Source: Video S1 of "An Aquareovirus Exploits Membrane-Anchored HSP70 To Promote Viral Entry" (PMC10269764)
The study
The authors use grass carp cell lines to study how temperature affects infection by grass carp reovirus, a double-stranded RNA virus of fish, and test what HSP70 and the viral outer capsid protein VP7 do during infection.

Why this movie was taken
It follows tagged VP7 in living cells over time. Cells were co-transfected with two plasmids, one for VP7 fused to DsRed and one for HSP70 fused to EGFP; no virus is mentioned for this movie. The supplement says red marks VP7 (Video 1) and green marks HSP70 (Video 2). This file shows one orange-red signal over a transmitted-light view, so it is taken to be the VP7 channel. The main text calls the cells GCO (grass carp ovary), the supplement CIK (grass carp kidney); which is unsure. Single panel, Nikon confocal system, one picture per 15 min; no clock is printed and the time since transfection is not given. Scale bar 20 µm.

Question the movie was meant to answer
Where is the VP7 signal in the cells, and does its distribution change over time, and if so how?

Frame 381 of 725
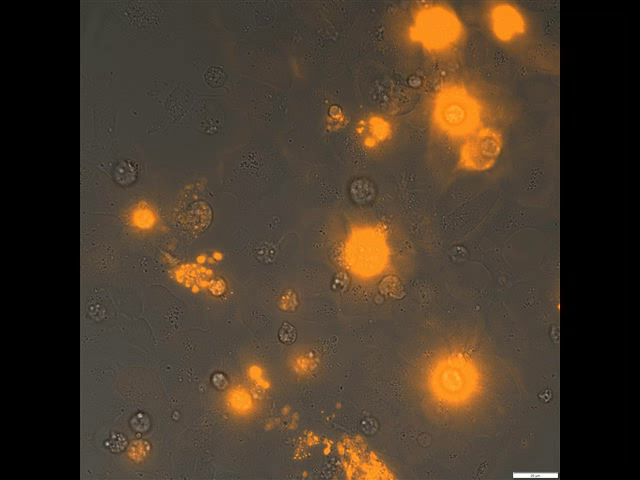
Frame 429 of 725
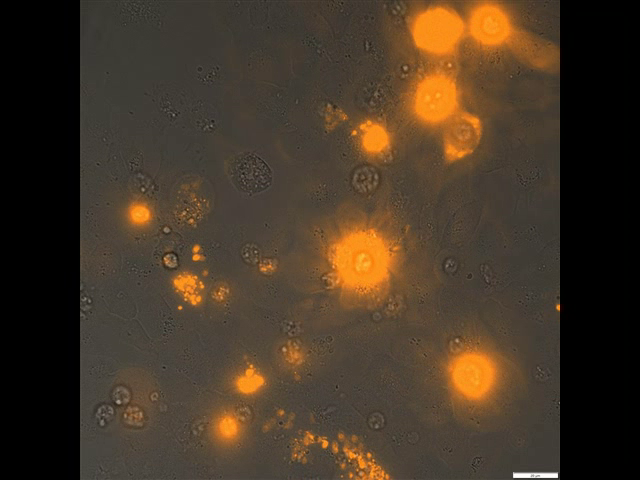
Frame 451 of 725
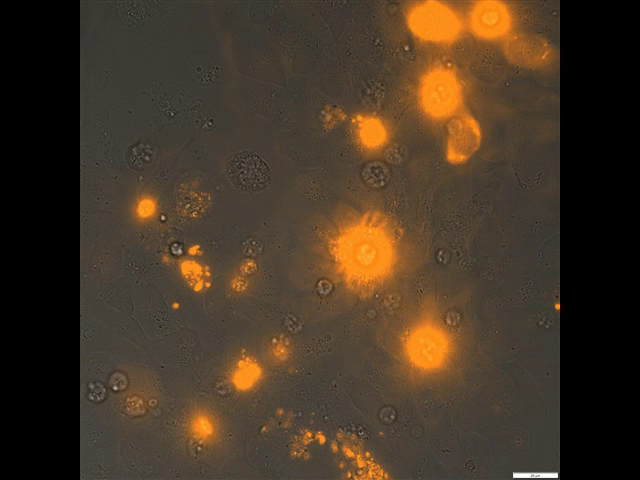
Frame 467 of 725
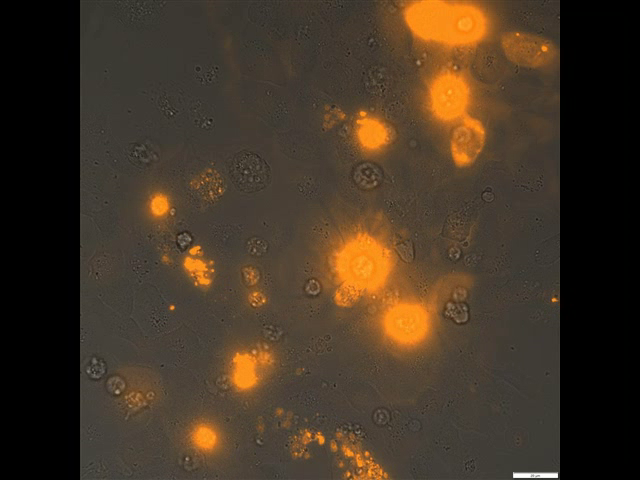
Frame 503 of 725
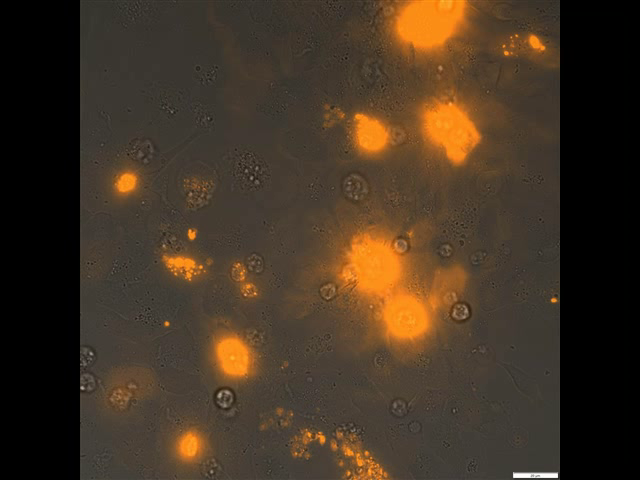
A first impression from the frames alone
A diffuse cell overlaps a VP7-laden remnant, the remnant stops being distinguishable, and the cell then condenses its own VP7. A small, coarse VP7-labelled granular body, probably left by the bottom-left cell that condensed early, is visible near the lower left from about 371. By 474-515 a dim, smooth VP7 sheet lies over or around it. At 535 granules sit inside the sheet, and by 556-561 no separate remnant is clear. Bright bodies then appear in that cell at 597-609. Cells can engulf dead neighbours, and aggregated protein can seed conversion of a soluble pool. Uptake of preformed VP7 seeding this late conversion is my inference; the notes treat the event as a simple delay. Overlap in a flat projection, with unrelated later nucleation, is the main alternative.

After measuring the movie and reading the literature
Debris lies on a cell without evident seeding
In one cell, a dead-cell remnant carrying a viral protein overlaps a cell that later clumps its own copy of that protein, but the remnant stays visible and the clumps start mainly at the cell's edge, so the movie gives no evidence that swallowed debris started the clumping.

The two tests that would settle this, depth of the remnant and a comparison of many cells with and without debris, cannot be run here. There is one remnant, one condensing cell and one projection; the second movie is the HSP70 channel of the same event. What follows rests on that single case.

The reader proposed that a diffuse cell took up a VP7-loaded remnant, which then seeded the cell's own VP7. The overlap is real. The remnant is a granular, refractile VP7 body that drifts up from the lower left, then settles and flattens from about frame 451. The dim sheet it first meets was visible from about 381 and stays separate and dim; the cell that condenses is another one, first visible at 511-521. The first account merged the two.

The remnant did not vanish at 556-561. Red signal on and around it rose together, hiding it in the coloured picture. In transmitted light its disc persists through body formation and, by eye, to about 721 in the HSP70 movie.

Bodies begin at about 561-575. They form a rim: at the far tip, 25-40 px from the remnant, and along the upper edge, with the remnant area a gap. Rim bodies also appear in 3 of 3 other cells viewed closely with no VP7 debris visible over them, though one of these, F, had an unlabelled body crossing it. Away from the remnant, the focal cell's diffuse level just before or at onset was about 113-156, above the bodies of 4 of 4 comparison cells (about 45-90, with one tip at 104), so there is no sign of a lowered threshold. These are display values.

Several results lean the other way. The lag from first visibility (about 50-55 frames, near 3 h) is shorter than in 3 of 4 cells and equal to B, though expression also rose steeply. Upper-edge bodies arise near the remnant's earlier place, a minute spot touches it at 555, early HSP70 spots lie around it, and later bodies gather beside it. The dim sheet's lack of confirmed bodies is a weak negative, because its level stayed low, and one late reading at 701 was not resolved.

So seen: overlap, persistence of the remnant, rim-first bodies. Untested: uptake, seeding and the cause of condensation. Uptake without consequence remains possible. The paper reports the condensation itself (Fig. 5D) and nothing found there concerns debris. Phagocytosed aggregates seeding soluble protein is known for huntingtin in flies; this movie adds no case.

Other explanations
1. Remnant engulfed but inert (about 15%). Seen: it flattens from 451, stays with this cell to near the end, and lies inside its outline in both channels. Against: adhesion on top or below gives the same picture; no loss of granules is evident. Untested: depth.
2. Engulfed and seeding the cell's own VP7 (about 5%). For: timing after overlap, short lag, upper-edge bodies near its earlier place. Against: spots at the far tip by 561, remnant not consumed, no lowered diffuse level, rim bodies in 3 of 3 cells without visible VP7 debris. The dim sheet, in contact with the remnant for about 70 frames, formed no confirmed bodies; a weak test, since its level (about 30) is below onset levels elsewhere.
3. Apparent merging from display: the overlay brightens and clips around the remnant. This explains 'stops being distinguishable' and is compatible with all the above.

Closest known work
Nearest for this movie: PMC10269764 (source, passages read): same condensation; no debris.
Nearest for the proposed mechanism: PMC7297539 (passages read): in fly brain, phagocytosed mutant huntingtin aggregates convert soluble huntingtin in other cells. Same logic; there with genetics and two tags, here an untested idea on one cell and another protein.
Search openings only, not opened: PMC5818177 (tau seeds); PMC10837083 and PMC5712531 (non-professional engulfment); PMC4418822 (NS80 inclusions do not retain VP5/VP7).
Left as new: nothing that this movie shows.

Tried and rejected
- Brightness tracking of cells: tracks jumped between neighbours; replaced by fixed boxes (cell G gave none) and then by grid readings off the remnant, because the focal box included remnant and glow.
- Remnant texture tracking: valid to about 565-571; first version ran out of memory; cv2 absent.
- Loss of remnant VP7 as a sign of digestion: not usable, cell signal dominates.
- Lag as a test: one focal cell against four with different expression rates.
- DsRed aggregation search and VP7 distribution search: no direct precedent.

